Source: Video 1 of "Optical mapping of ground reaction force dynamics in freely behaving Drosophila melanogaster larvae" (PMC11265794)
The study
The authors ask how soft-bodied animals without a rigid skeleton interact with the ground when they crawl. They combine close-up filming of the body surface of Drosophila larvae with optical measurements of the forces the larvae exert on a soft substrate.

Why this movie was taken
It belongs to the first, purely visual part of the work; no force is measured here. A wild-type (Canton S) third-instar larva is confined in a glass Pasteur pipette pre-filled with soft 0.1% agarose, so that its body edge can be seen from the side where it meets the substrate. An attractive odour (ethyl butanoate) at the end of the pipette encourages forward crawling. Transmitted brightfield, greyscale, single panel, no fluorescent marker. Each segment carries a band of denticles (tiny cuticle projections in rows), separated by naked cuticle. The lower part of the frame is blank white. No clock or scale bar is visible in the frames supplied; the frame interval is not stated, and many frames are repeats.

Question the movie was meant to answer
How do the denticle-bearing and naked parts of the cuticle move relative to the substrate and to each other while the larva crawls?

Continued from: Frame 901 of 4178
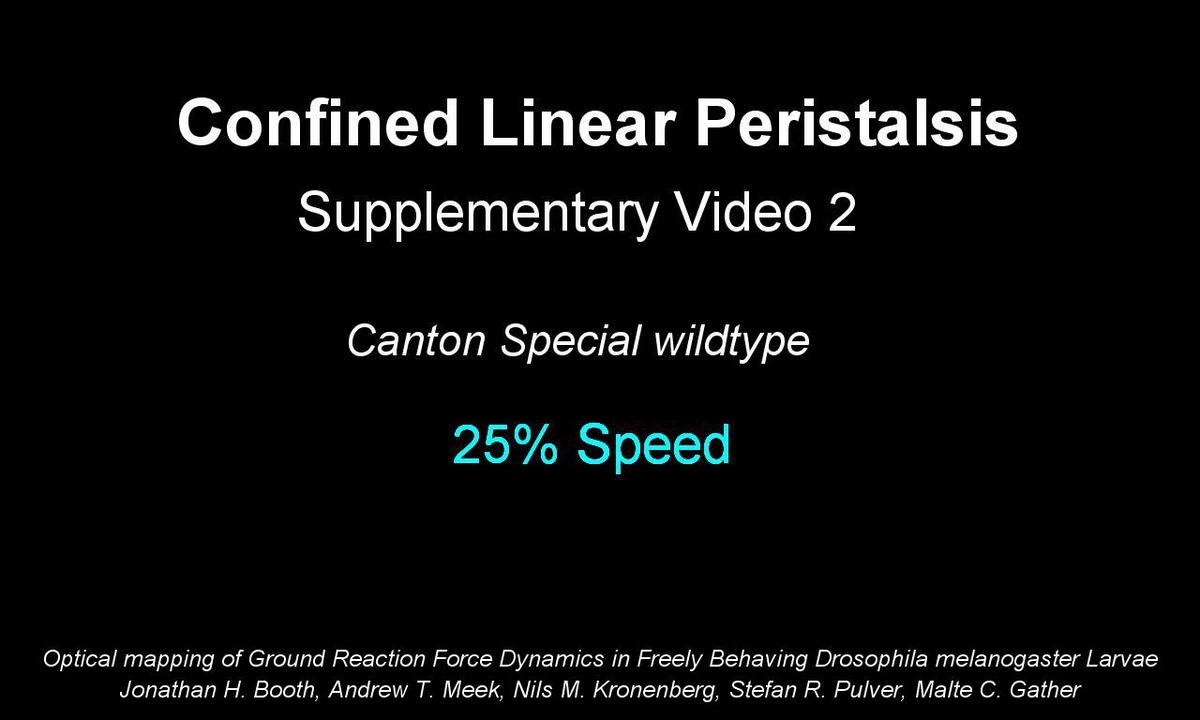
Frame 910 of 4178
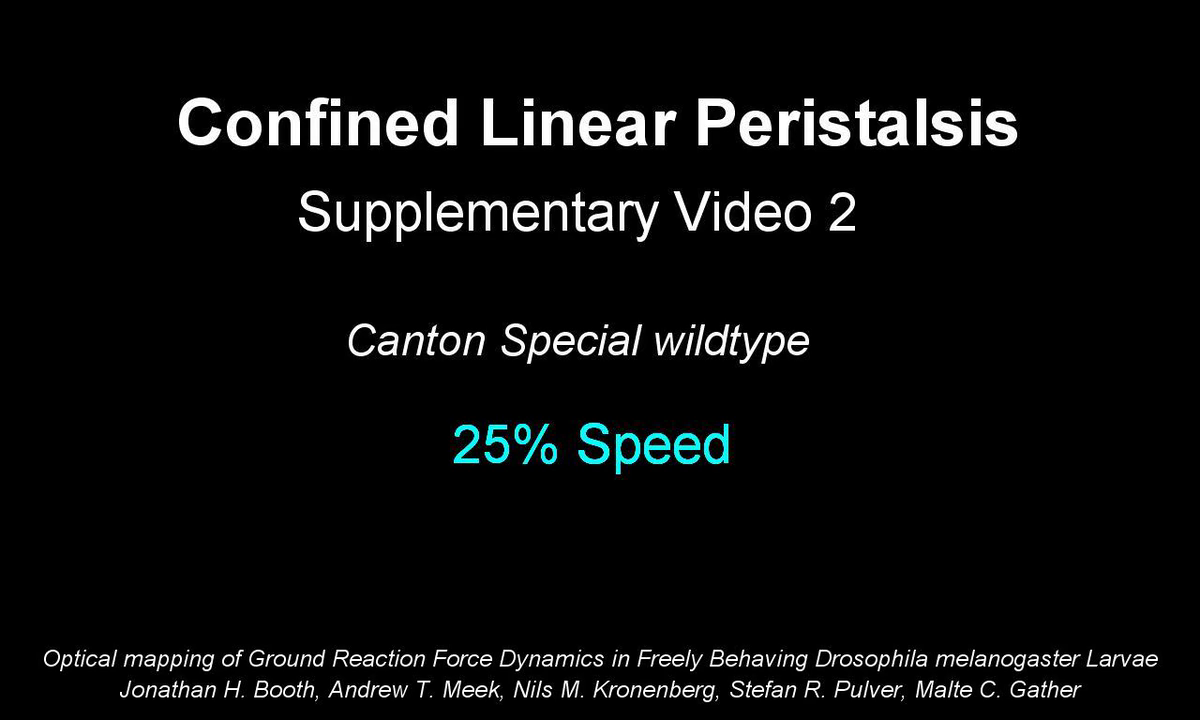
The larva is out of view throughout this interval, because the title card is unchanged, so nothing new can be said about its muscles, cuticle or grip. The fourth wave had already passed headward out of view, so its end was not seen, and this pause is an edit rather than a rest between strides.

The card names the same wild-type strain and quarter speed, but does not say whether the coming footage replays the strides already seen. Any waves that follow should therefore not be counted as independent repeats unless the gut, tail and denticle bands show a different sequence. Slower playback could help with points left open so far: whether a denticle pad compacts before it lifts, how far it slips after planting, and whether the gut moves before the body wall around it.

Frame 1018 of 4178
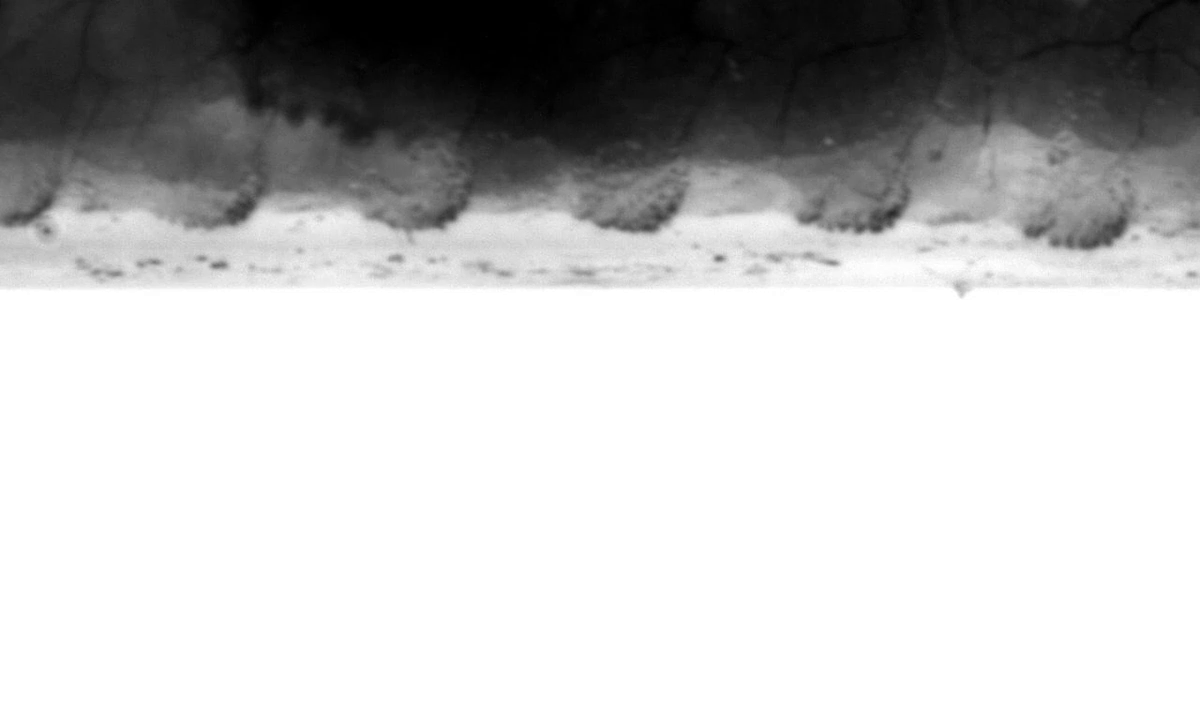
The larva is back in view at rest length, with no contraction wave evident in this stretch. Six denticle pads stand at nearly even intervals and similar depth, with the tailmost slightly lower, and smooth, shallow naked cuticle spans the gaps. Longitudinal muscles here are therefore probably relaxed, or at least similarly active, while haemolymph pressure holds the wall out.

The posture, the lobed gut edge and the tracheal threads closely match the opening of the full-speed footage, so this is probably the same bout slowed down. The waves to come should not be counted as new strides unless they differ.

The pads' densest, steepest toothed edge faces tailward. That asymmetry could help resist backward slip, although the slides seen earlier show that soft agarose can still yield. The pads bulge into the agarose without visibly reaching its lower boundary, so gel deformation may account for part of any slip.

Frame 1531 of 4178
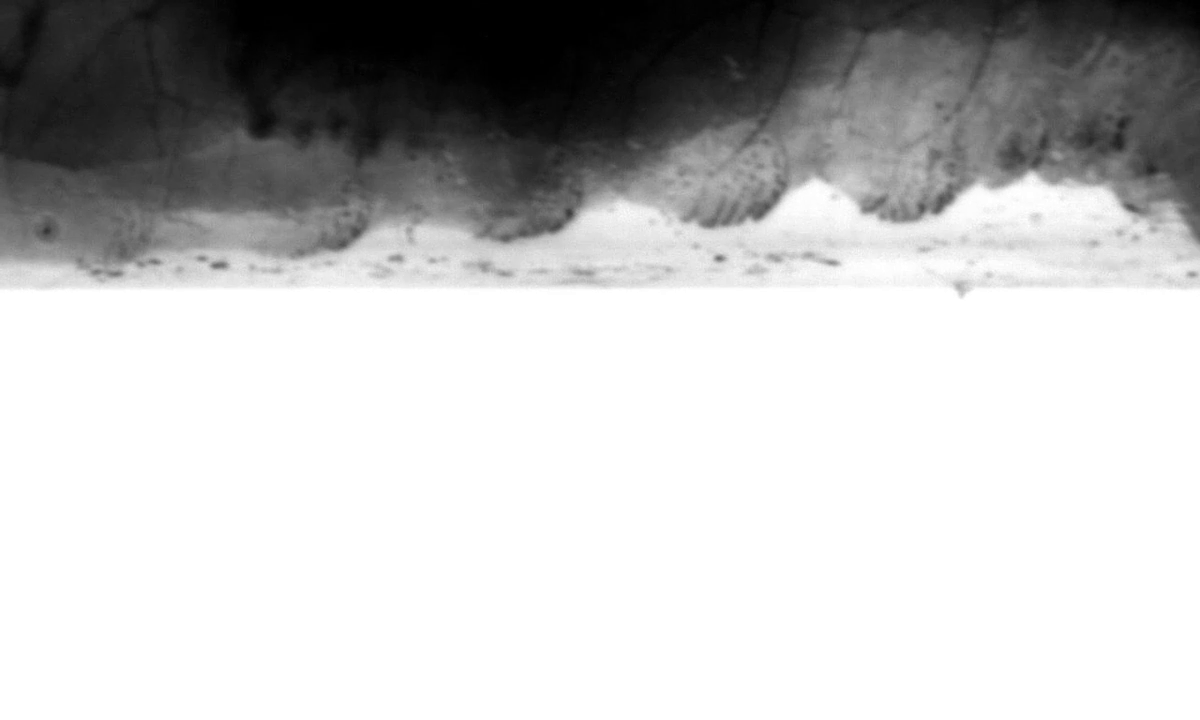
The larva is starting a tail-to-head contraction wave, probably the first wave replayed at quarter speed. Every denticle band first slid tailward with its spacing nearly kept. The rearmost then stopped, turned headward, darkened and compacted, and its neighbour has begun to follow. Bands farther forward have slid over half a segment and sunk into the agarose, so contact does not lock them.

The rear pads rose before they crowded, and only then did naked cuticle between them buckle into steep arches. Compaction before lifting, suggested in the second wave, is therefore not a general rule. Early lifting may reflect tilting or internal pressure changes before local longitudinal muscles shorten visibly.

The gut's lobed front stayed almost still relative to the agarose while the wall slid tailward around it, and its rear margin drew headward. Gut and wall are thus only loosely coupled, which supports visceral pistoning.

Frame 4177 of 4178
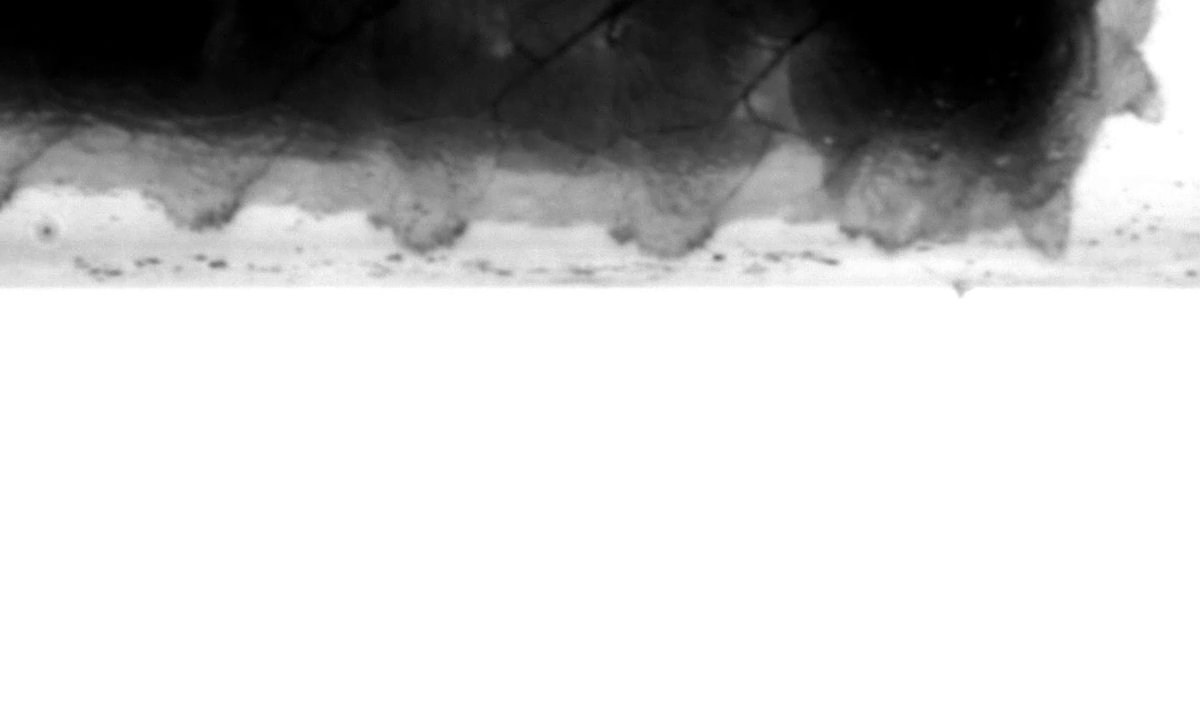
The larva has gone through its four contraction waves again at quarter speed, and the recording ends with the rear segments re-extended behind the last one. The bands, gut, tracheae and tail pass through the same positions in the same order as at full speed, so this is a replay of one bout and adds no independent strides. Specks in the surroundings keep their positions, so the tail's arrival is real displacement.

Slow playback shows each cycle more clearly. Before every wave, the whole visible row slid tailward together, by about a third to two thirds of a segment, usually before segments in view had shortened. The wave then took each pad in turn: it compacted, its tailward teeth folding in first, and was tucked into a cleft while naked cuticle bulged between pads. The pad travelled headward, unfolded and came down. Net gain from rest to rest was about one segment in the first and third waves but only about half in the second and fourth, roughly three segments in all. The gut moved at other times than the wall, gliding headward inside planted segments after a wave and surging from the rear as the next began.

At the end the three rear pads and tail underside lie low, while pads toward the head sit progressively higher, so support is probably restored from the tail forward. Dark teeth also mark the headward edges of several pads, so my earlier suggestion of tailward-biased grip is too simple. In known larvae some denticle rows point forward and others backward (PMC4890672), which could resist slip either way.

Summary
The larva crawls on a hydrostatic skeleton: body-wall muscles shorten segments against pressurised haemolymph, and relaxation with internal pressure probably re-extends them. At frame 118, six denticle pads stood near resting spacing. One tail-to-head wave had crossed this stretch by frame 352. A second entered by 442 and moved headward by 478. A third was under way at 622–658, when the tail tip confirmed the head direction. A fourth, probably starting at 757 and clear at 811, had passed headward out of view before the title card at 901–910. Before every wave the whole visible row slid tailward, by about a third to two thirds of a segment. The wave then more than recovered it: net gain from rest to rest was about one segment in the first and third waves and about half a segment in the second and fourth. Footage from 1018 to 4177 replays the same bout at quarter speed, so there are four waves, not eight. No clock is shown, so timing is by frame number only.

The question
The movie answers this in good part. The two surfaces exchange roles. At rest, denticle pads bulge into the agarose and naked cuticle is set back between them. In the wave, each pad compacts, its tailward teeth folding in first, and is tucked into a cleft, while the naked cuticle bulges out between pads (442–478, 610–658). The denticles are thus withdrawn while the segment travels headward, then unfold, descend and broaden as it is set down, and the naked cuticle smooths again. Planted pads are not fixed: some held their place (901), whereas whole rows slid by half a segment or more (352, 442, 757, 1531). Compaction preceded lifting in one step (478) but followed it in another (1531). Contact, grip and load cannot be separated without force measurements, and individual denticle rows were not tracked.

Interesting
The gut moved out of step with the body wall. Its front glided headward by nearly half a segment while bands and tracheae stood still (352–393) and by nearly a full segment after the second wave, and its rear surged forward as the wall slid back before the third. This supports visceral pistoning, known from other larvae, which might help advance mass early in the stride. Confidence: high for the relative motion, low for its function. Test: label gut and muscles in different fluorophores and track both.

The tailward slide came before all four waves and began at nearly even spacing, so it is a regular part of the cycle here. The two strides with the largest slides gained least, though four strides cannot establish a rule. Extension of segments nearer the head may push the row back; transverse muscles, which contract together between waves in other larvae (PMC10409504), may help drive that. Confidence: high for the slide, moderate to low for the cause. Test: image the whole larva with beads in agarose of several stiffnesses, and reduce denticles by epidermal *shavenbaby* knockdown.

Pads sometimes rose before their segments visibly shortened (811, 1531). Body tilt, pressure changes or muscles other than longitudinal ones could unload denticles early. Confidence: moderate for the order, low for the mechanism. Test: image muscle calcium during side-view crawling, then silence transverse-muscle motor neurons.

